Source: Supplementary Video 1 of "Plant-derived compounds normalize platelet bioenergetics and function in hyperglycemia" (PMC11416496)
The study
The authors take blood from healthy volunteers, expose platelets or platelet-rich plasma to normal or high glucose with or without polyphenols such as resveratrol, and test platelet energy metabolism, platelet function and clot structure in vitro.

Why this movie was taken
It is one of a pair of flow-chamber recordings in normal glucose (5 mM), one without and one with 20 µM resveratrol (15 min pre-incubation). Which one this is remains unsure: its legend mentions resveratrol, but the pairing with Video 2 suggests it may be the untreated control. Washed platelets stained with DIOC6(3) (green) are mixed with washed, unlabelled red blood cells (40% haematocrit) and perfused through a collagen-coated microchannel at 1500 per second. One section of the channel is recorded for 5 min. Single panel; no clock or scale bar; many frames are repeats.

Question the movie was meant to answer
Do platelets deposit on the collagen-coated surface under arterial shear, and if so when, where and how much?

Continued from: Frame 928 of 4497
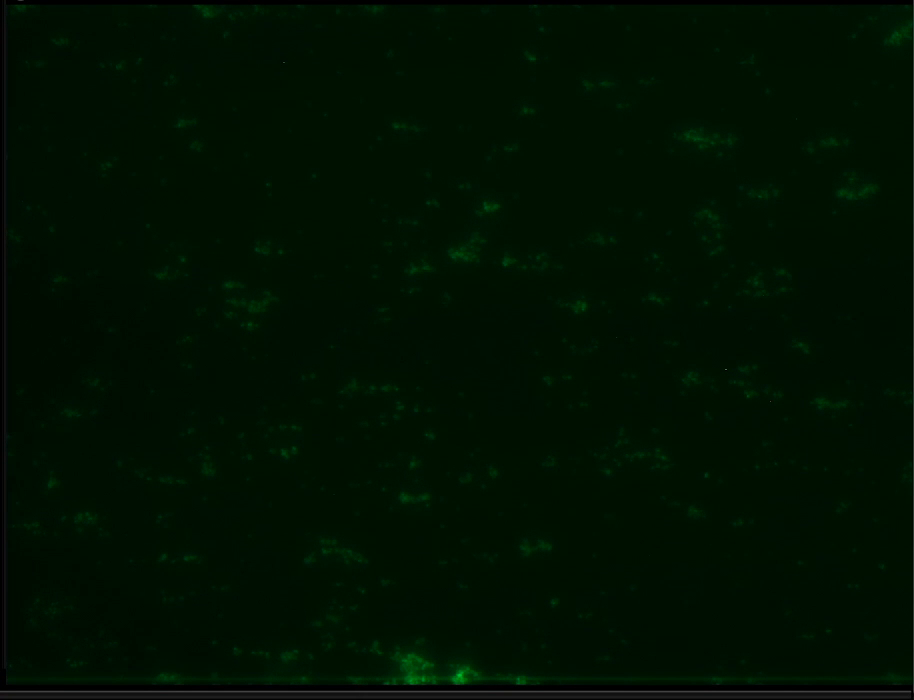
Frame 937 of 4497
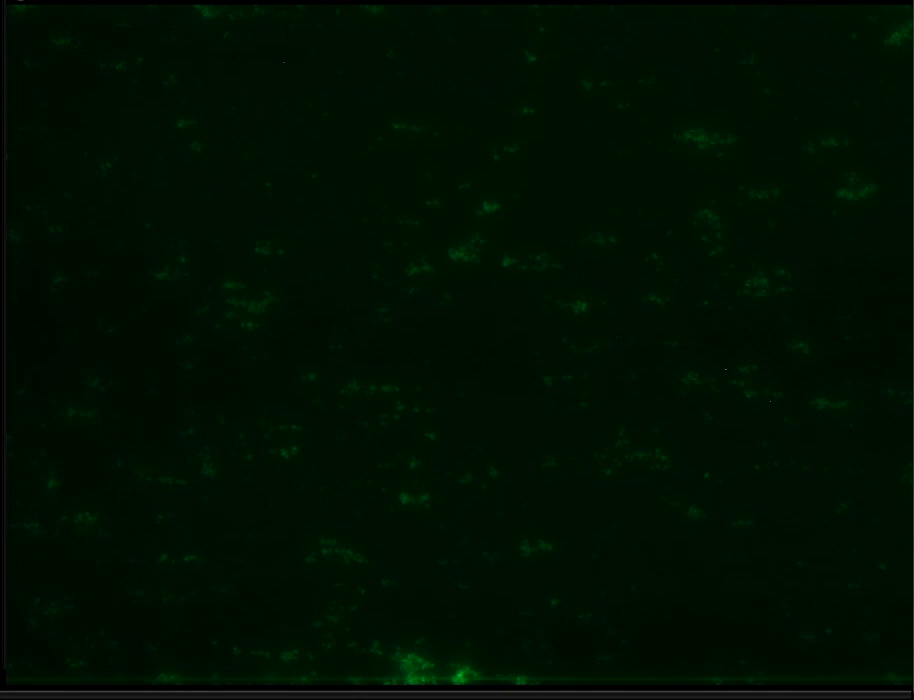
Platelet deposition is nearly steady over this interval of only about half a second. Almost every DIOC6(3)-labelled group keeps its place and outline, including the deposit at the side wall, which neither grows nor sheds visible mass. Platelets already held on collagen are therefore resisting the drag, presumably through α2β1 and αIIbβ3.

A few small groups may have gained platelets. One loose group toward one end of the field becomes denser at its centre, a faint single spot near the other end becomes a pair, and two short groups lengthen slightly. Those two fill in toward opposite ends of the channel, but two cases in so short a time say little about wake capture either way.

Some very faint specks weaken or disappear, but the whole field, bare collagen included, dims by about 8% at the same moment. That is a change in illumination or recording, so the fading specks are not evidence of failed tethers. Most collagen is still bare.

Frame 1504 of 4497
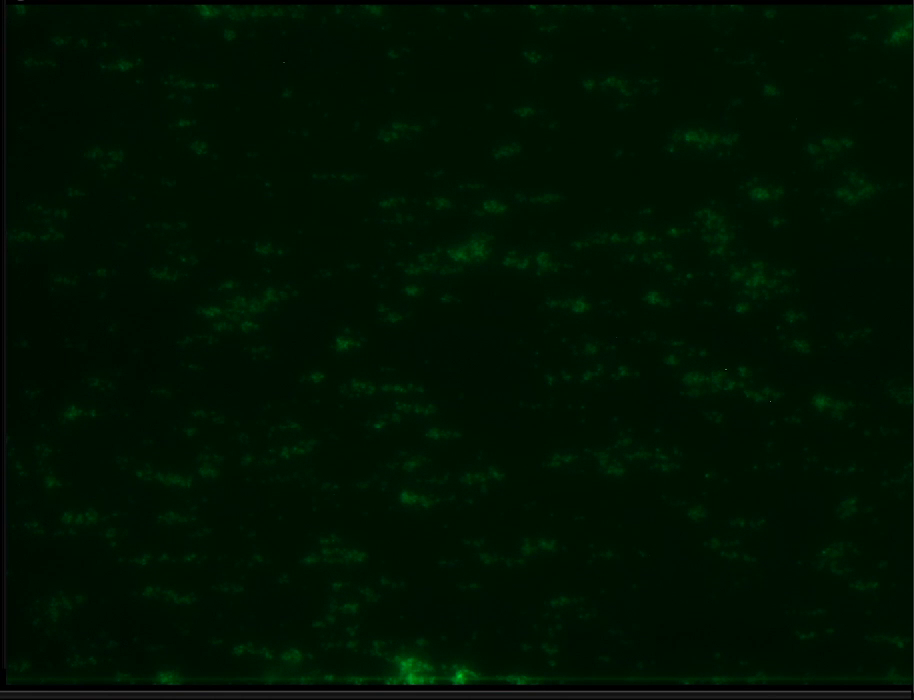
Platelets keep depositing steadily on the collagen, and coverage roughly doubles, to about 14% of the surface, so the near-standstill I noted last time reflected a very short interval rather than a plateau. DIOC6(3)-labelled groups appear at many formerly bare sites across the channel width. Most older groups hold position while gaining neighbours, indicating that firm adhesion, probably through α2β1 and αIIbβ3, now outweighs detachment.

Near mid-channel, scattered platelets fill in progressively into broken chains along the flow axis, and some neighbouring groups begin to join. Groups extend toward both ends of the channel, but about twice as much on their downstream side, so capture or creep in the wake of attached platelets still contributes. Collagen fibre alignment alone would not predict that bias.

Individual deposits brighten only modestly, and the large side-wall deposit barely grows, so platelets are mainly spreading over the surface rather than visibly building tall thrombi. Slight focus softening could hide some thickening. Bare patches persist between groups, perhaps because the collagen is unevenly adhesive.

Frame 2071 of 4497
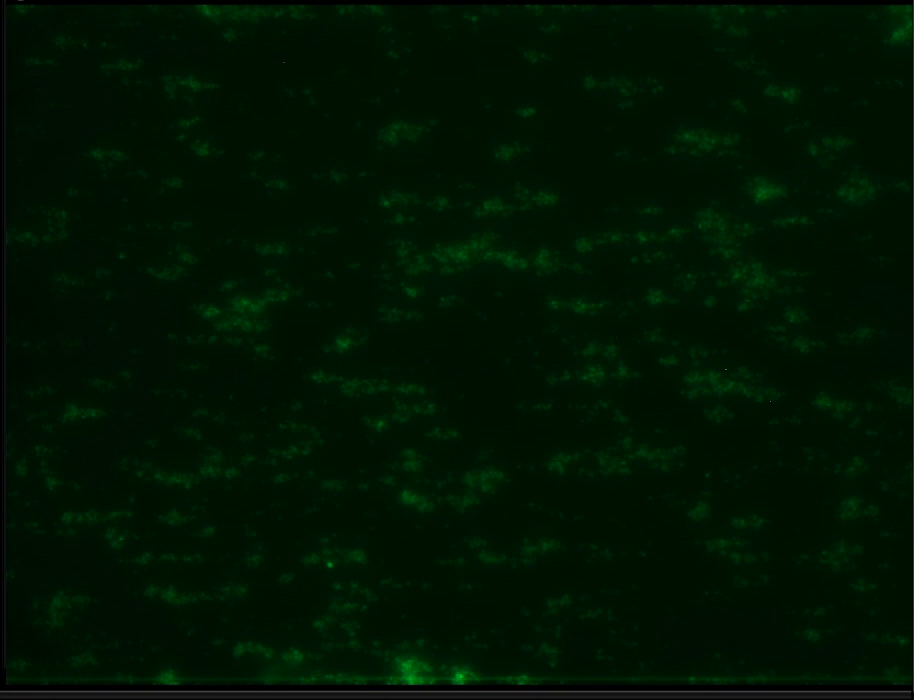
Platelets are now mainly consolidating existing sites on collagen, with less seeding of bare surface than before; coverage rises from about 14% to 20%. Near mid-channel, the largest DIOC6(3)-labelled group fills its gap and joins its neighbour into one band by mid-interval, while other broken chains close up more gradually. Platelets already held probably recruit passing ones through ADP, thromboxane and αIIbβ3, although continued capture on the same adhesive collagen would look similar. Growth is again about twofold greater on the downstream side of groups.

A gap beside that band stays almost bare while its borders fill in. Poorly adhesive collagen could explain it, but so could the fact that most new platelets land right beside others, which leaves any area that started empty behind. Growth is still mostly lateral: one compact group brightens in the second half, but the side-wall deposit barely changes, so tall thrombi are not evident. A few older groups dim or thin, perhaps through platelet loss, rearrangement or slight defocus.

Just after mid-interval an unusually bright, compact particle lands on a small group, creeps to its downstream edge and, within about a second, reappears some seven spot-widths downstream and slightly to the side, where it arrests on a loose group and stays. It behaves like a heavily labelled platelet or small clump that was re-caught, though debris is possible; it does not demonstrate activation.

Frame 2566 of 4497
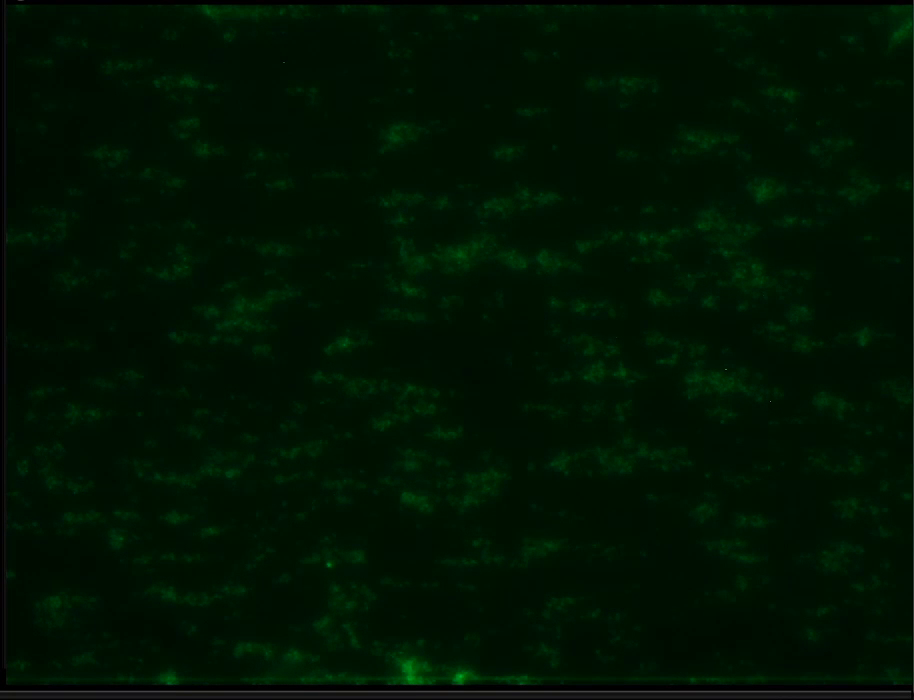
Platelet deposition is slowing a little, and most of the activity is now small additions to existing groups; coverage rises from about 20% to 25%. The mid-channel band thickens at one end and extends slightly at the other in the first half of the interval, a loose group beside the bare gap fills in, and a few short clusters gain platelets. Most other groups keep their places, so adhesion through α2β1 and αIIbβ3 probably still withstands the drag. The gap itself gains only faint, scattered specks, because collagen there is poor or because platelets mostly land beside others.

The brightest groups lose only a few per cent through most of the interval, without losing their footprints, so extensive detachment is unlikely. The clear dimming at the very end is different: the whole field, bare collagen included, drops by about a tenth at once. That is a step in illumination or recording, not platelet loss, flattening or falling mitochondrial potential.

The side-wall deposit neither grows nor sheds clearly, and the compact bright point stays fixed. Platelets are still not visibly building tall thrombi.

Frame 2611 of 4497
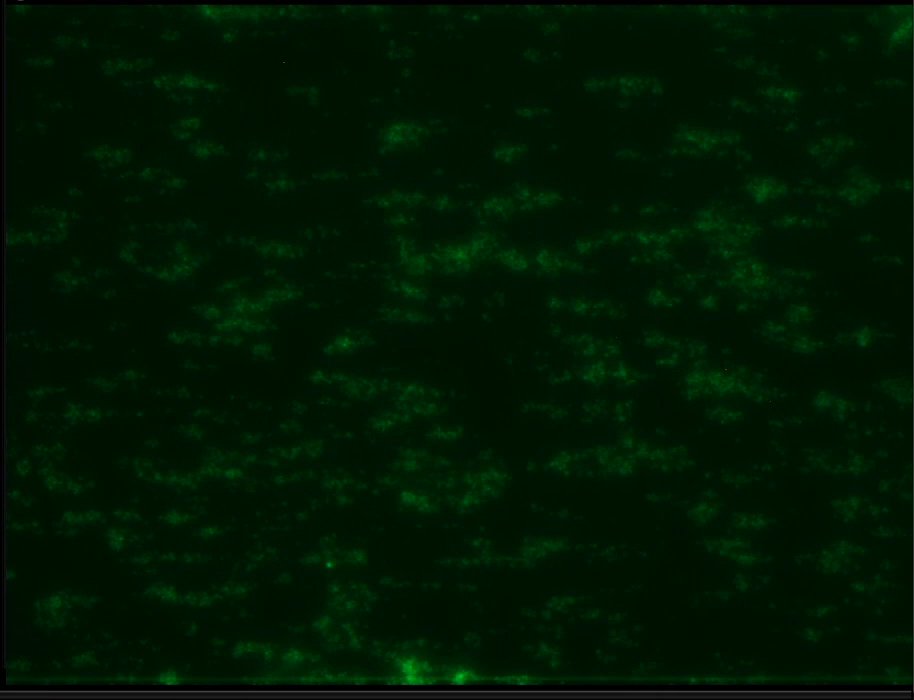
Platelet deposition is almost unchanged over this short interval, about three seconds, and the adherent platelets hold on against the flow. Nearly every DIOC6(3)-labelled group, including the mid-channel band and the side-wall deposit, keeps its place and outline, while the bare gap beside the band stays essentially empty.

The groups do look brighter and more clearly defined, but they brighten together across the channel, mostly in the middle of the interval, without spreading, and bare collagen brightens in the same proportion. Platelets landing would add signal patchily and fill in edges, and a focus shift would sharpen groups without lifting bare areas. This is therefore a rise in illumination or recorded gain, ending about a tenth above the level before the dip, not recruitment.

The fixed footprints fit firm adhesion, probably through α2β1 and αIIbβ3, with new capture too slow to register here. Brightness before and after this step should not be compared directly as platelet signal.

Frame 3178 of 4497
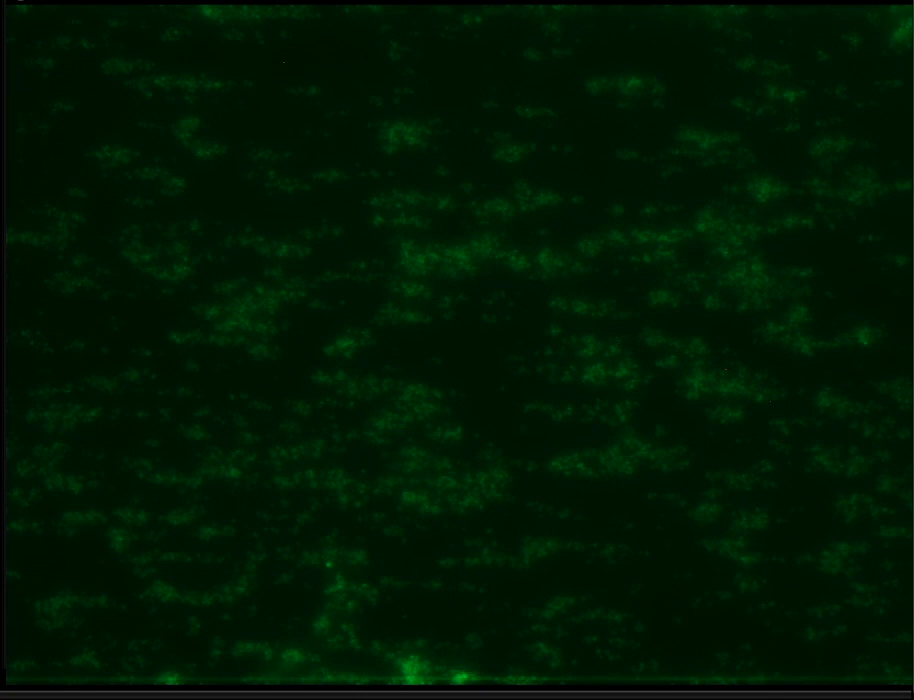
Platelets are again slowly adding to deposits they already occupy, so capture has not stopped; coverage edges up to about a third of the surface. Near mid-channel, a hollow, U-shaped group of DIOC6(3)-labelled platelets fills in gradually until it forms one granular patch, and scattered platelets beside it thicken into a loose band along the flow axis. Elsewhere, a thin chain comes to link two groups and a curved group lengthens at one end. Platelets on the rims probably catch passing ones through released ADP, thromboxane and αIIbβ3, though direct capture on collagen inside the hollow fits equally well.

The large bare gap stays nearly empty even as its neighbours fill. That fits locally poor collagen, but also growth that happens mainly beside platelets already held.

Several bright centres dim while their surroundings gain signal. Platelets may be rearranging or spreading, or the dye may be bleaching; the fine grain of the deposits is kept, so progressive defocus is a weak explanation. The side-wall deposit holds without growing, but a small group near that wall, just below the compact bright point, brightens by about a fifth against this trend. Deposition otherwise still widens coverage without visibly building tall thrombi.

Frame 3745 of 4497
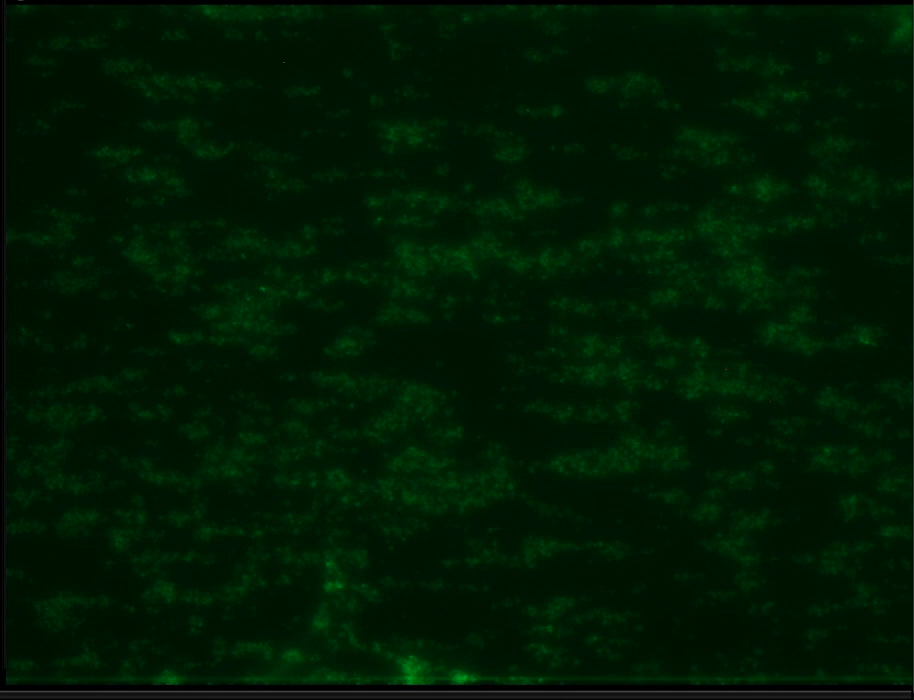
Platelets are still adding slowly to the surface, mainly by bridging and filling between groups already anchored; coverage reaches some 35–39%. A thin row of DIOC6(3)-labelled platelets strengthens between the mid-channel band and a neighbouring group, and the spaces within loose clusters on the near side of the bare gap fill gradually. Platelets caught on these edges probably join through αIIbβ3 as well as binding collagen. The large gap gains mostly isolated specks at its rim.

Beside the side wall, the small group below the compact bright point brightens by about a quarter into two bright parts, and a diagonal link toward the wall becomes clearer early and persists. This is the one place where platelets seem to be packing more densely or stacking.

Most other centres grow dimmer while keeping their footprints, so coverage elsewhere widens without visibly taller thrombi. Spreading or bleaching could contribute; the fine grain is kept, so defocus is less likely. The compact bright point also stays in place and dims gradually, by about a fifth, in step with the older deposits, so it has neither detached nor been suddenly buried. A short bright streak appears on another group before mid-interval and stays, probably a strongly labelled platelet, small clump or debris.

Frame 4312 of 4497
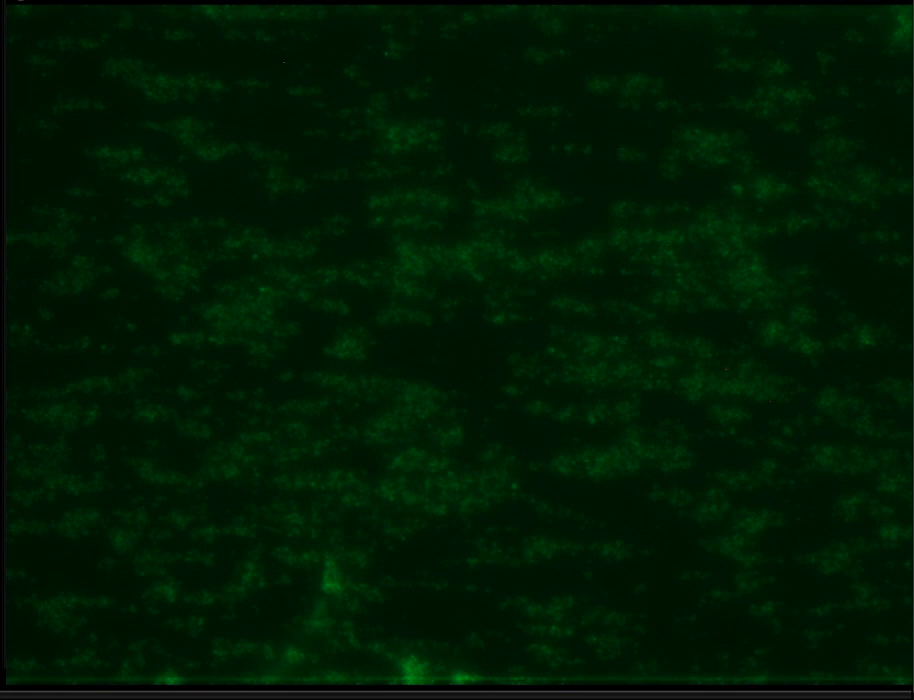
Platelet deposition has slowed further but has not stopped: coverage still rises by a few per cent of the surface, to roughly 40%, mostly as loose groups fill in. Nearly every DIOC6(3)-labelled group keeps its footprint, so anchorage, probably through α2β1 and αIIbβ3, withstands the drag. The core of the large bare gap remains almost empty, but platelets advance into it along one side. The gap is therefore being narrowed from its edges, as expected if platelets are caught mainly beside others, with or without poorer collagen in the middle.

The clearest change is near the side wall, where a small two-part deposit fills early into a compact wedge and the diagonal link below it blurs into a soft haze. The wedge keeps brightening, by about 15%, while most deposits dim. Platelets there may be packing together through αIIbβ3 or stacking above the focal plane, a possible hint of local thickening; height is not measured. The main wall deposit does not grow.

Elsewhere groups dim a little more without shedding visible pieces. Bleaching or spreading remain possible, so dimming alone does not show platelet loss. Deposition is clearly sustained, but whether resveratrol was present cannot be decided from this recording.

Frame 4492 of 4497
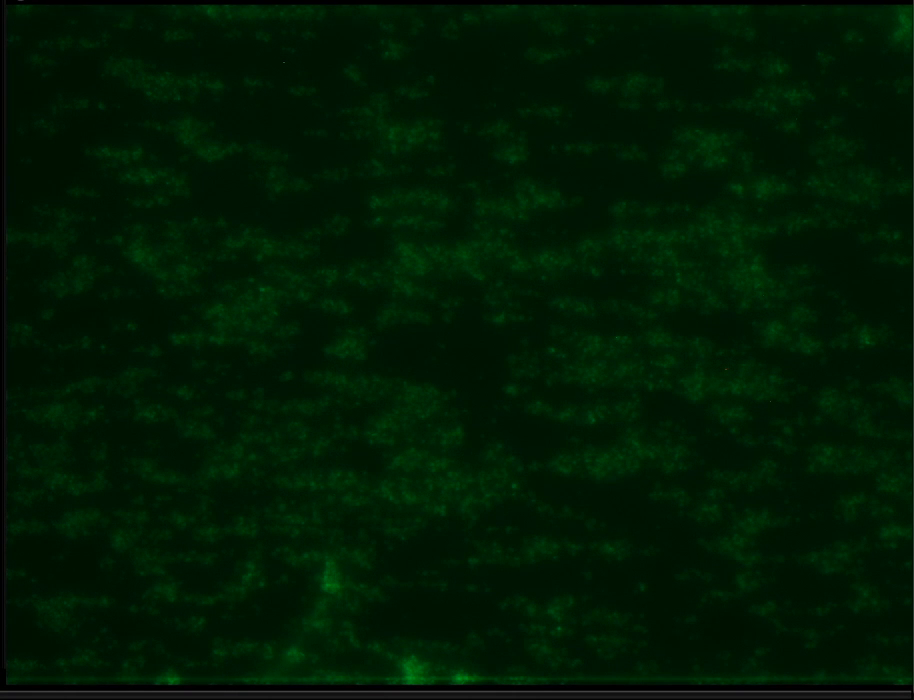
Platelet deposition is essentially steady as the recording ends. Nearly every DIOC6(3)-labelled group keeps its footprint, so firm adhesion, probably through α2β1 and αIIbβ3, still resists the drag. Capture has slowed but may not have stopped: one beaded row of platelets partly closes into a faint continuous line along the flow axis. The slight dimming elsewhere is too small to read as platelet loss.

Near the side wall, the compact wedge and the hazy link beneath it persist without clear growth. Their persistence while neighbouring groups stay better defined makes local stacking above the focal plane somewhat more plausible, though height remains unmeasured.

Overall, platelets do deposit under this flow: brief tethers came first, then sustained attachment and widening coverage, with later slow infilling. The result is mostly a patchy, apparently thin layer with bare collagen between groups. This recording alone cannot reveal whether resveratrol was present or changed that outcome.

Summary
Times assume the 4497 frames span the stated 5 minutes. Washed platelets flow with red cells, which normally push them toward the wall. In other work, GPIb slows platelets on von Willebrand factor, GPVI and α2β1 secure them on collagen, and ADP, thromboxane and αIIbβ3 recruit more. These receptor steps are inferred here.

The red-cell suspension probably displaced earlier fluorescent fluid from the midline outward, mostly within about 5 s and almost completely by 10 s. Platelets made first contacts at about 4–10 s, several of them brief. By about 47 s (frame 712), many small groups were held. Platelets then seeded bare collagen until about 1.7 min, and from there mainly extended and joined existing groups. New signal lay about twice as often on the downstream side of existing groups (nearly three times early on), the side toward which isolated platelets creep, so capture or creep in the wake of attached platelets probably helped make the chains. Deposition slowed gradually but was still widening coverage late in the recording. The layer appeared mostly thin. Whole-field brightness steps near 62 s and 171–174 s also affect bare collagen and are not platelet events.

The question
Yes: platelets deposit on the collagen-coated surface under this flow. Candidate first contacts appear around frames 64–82 (4–5 s), the first attachments that last from about frame 89 (6 s), several by frame 145 (10 s), and widespread deposits by frame 712 (47 s). They occur across the channel width, in patches lengthened along the flow, with the brightest early deposit at one side wall. Depending on threshold, platelets cover about 4–5% of the surface at 47 s, 14% at 1.7 min, 20% at 2.3 min, a quarter at 2.8 min and 37–43% at the end. Height and platelet number are not resolved.

The paired recording, measured the same way, ends with a little under half this coverage. If Video 2 is the treated sample, as its legend says, that fits other work in which a higher resveratrol dose (0.25 mM) halved thrombus formation from healthy blood on collagen at 1000 per second (PMC9026466). The legends leave the identity of this movie unsettled, and one pair is not proof: repeat assays at 1500 per second vary widely within and between donors (PMC3552855).

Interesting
One mid-channel area keeps a bare core from frame 712 to 4492 while its borders fill and one side advances into it. Collagen there may be sparse. However, most new platelets land right beside others, bare areas of similar size occur elsewhere for much of the recording, and seeding inside this one was not consistently lower than at equal distance from platelets elsewhere. Growth from neighbours could therefore explain it. Confidence in poor collagen is low; imaging anti-collagen or second-harmonic signal before perfusion would test it.

Coverage widens while the brightest older centres lose about a third of their signal between frames 2611 and 4492 but keep their footprints. Their fine grain is unchanged, so progressive defocus is unlikely. Bleaching is simplest; platelets may also be spreading, or losing mitochondrial potential and so DIOC6(3). Confidence is low. A potential-independent label such as anti-CD41, confocal stacks and a TMRM channel would separate these.

A bright particle lands at about frame 1801, slips downstream and re-arrests within about a second. The small group just beneath it then keeps brightening into the late wedge while other deposits dim. A strongly labelled platelet or small clump may have helped seed local thickening, although that group was already growing and chance or debris could explain the match. Confidence is low. Height imaging with P-selectin or active-αIIbβ3 (PAC-1) labelling, with and without P2Y12 or αIIbβ3 blockade, would test whether activated platelets recruited others there.

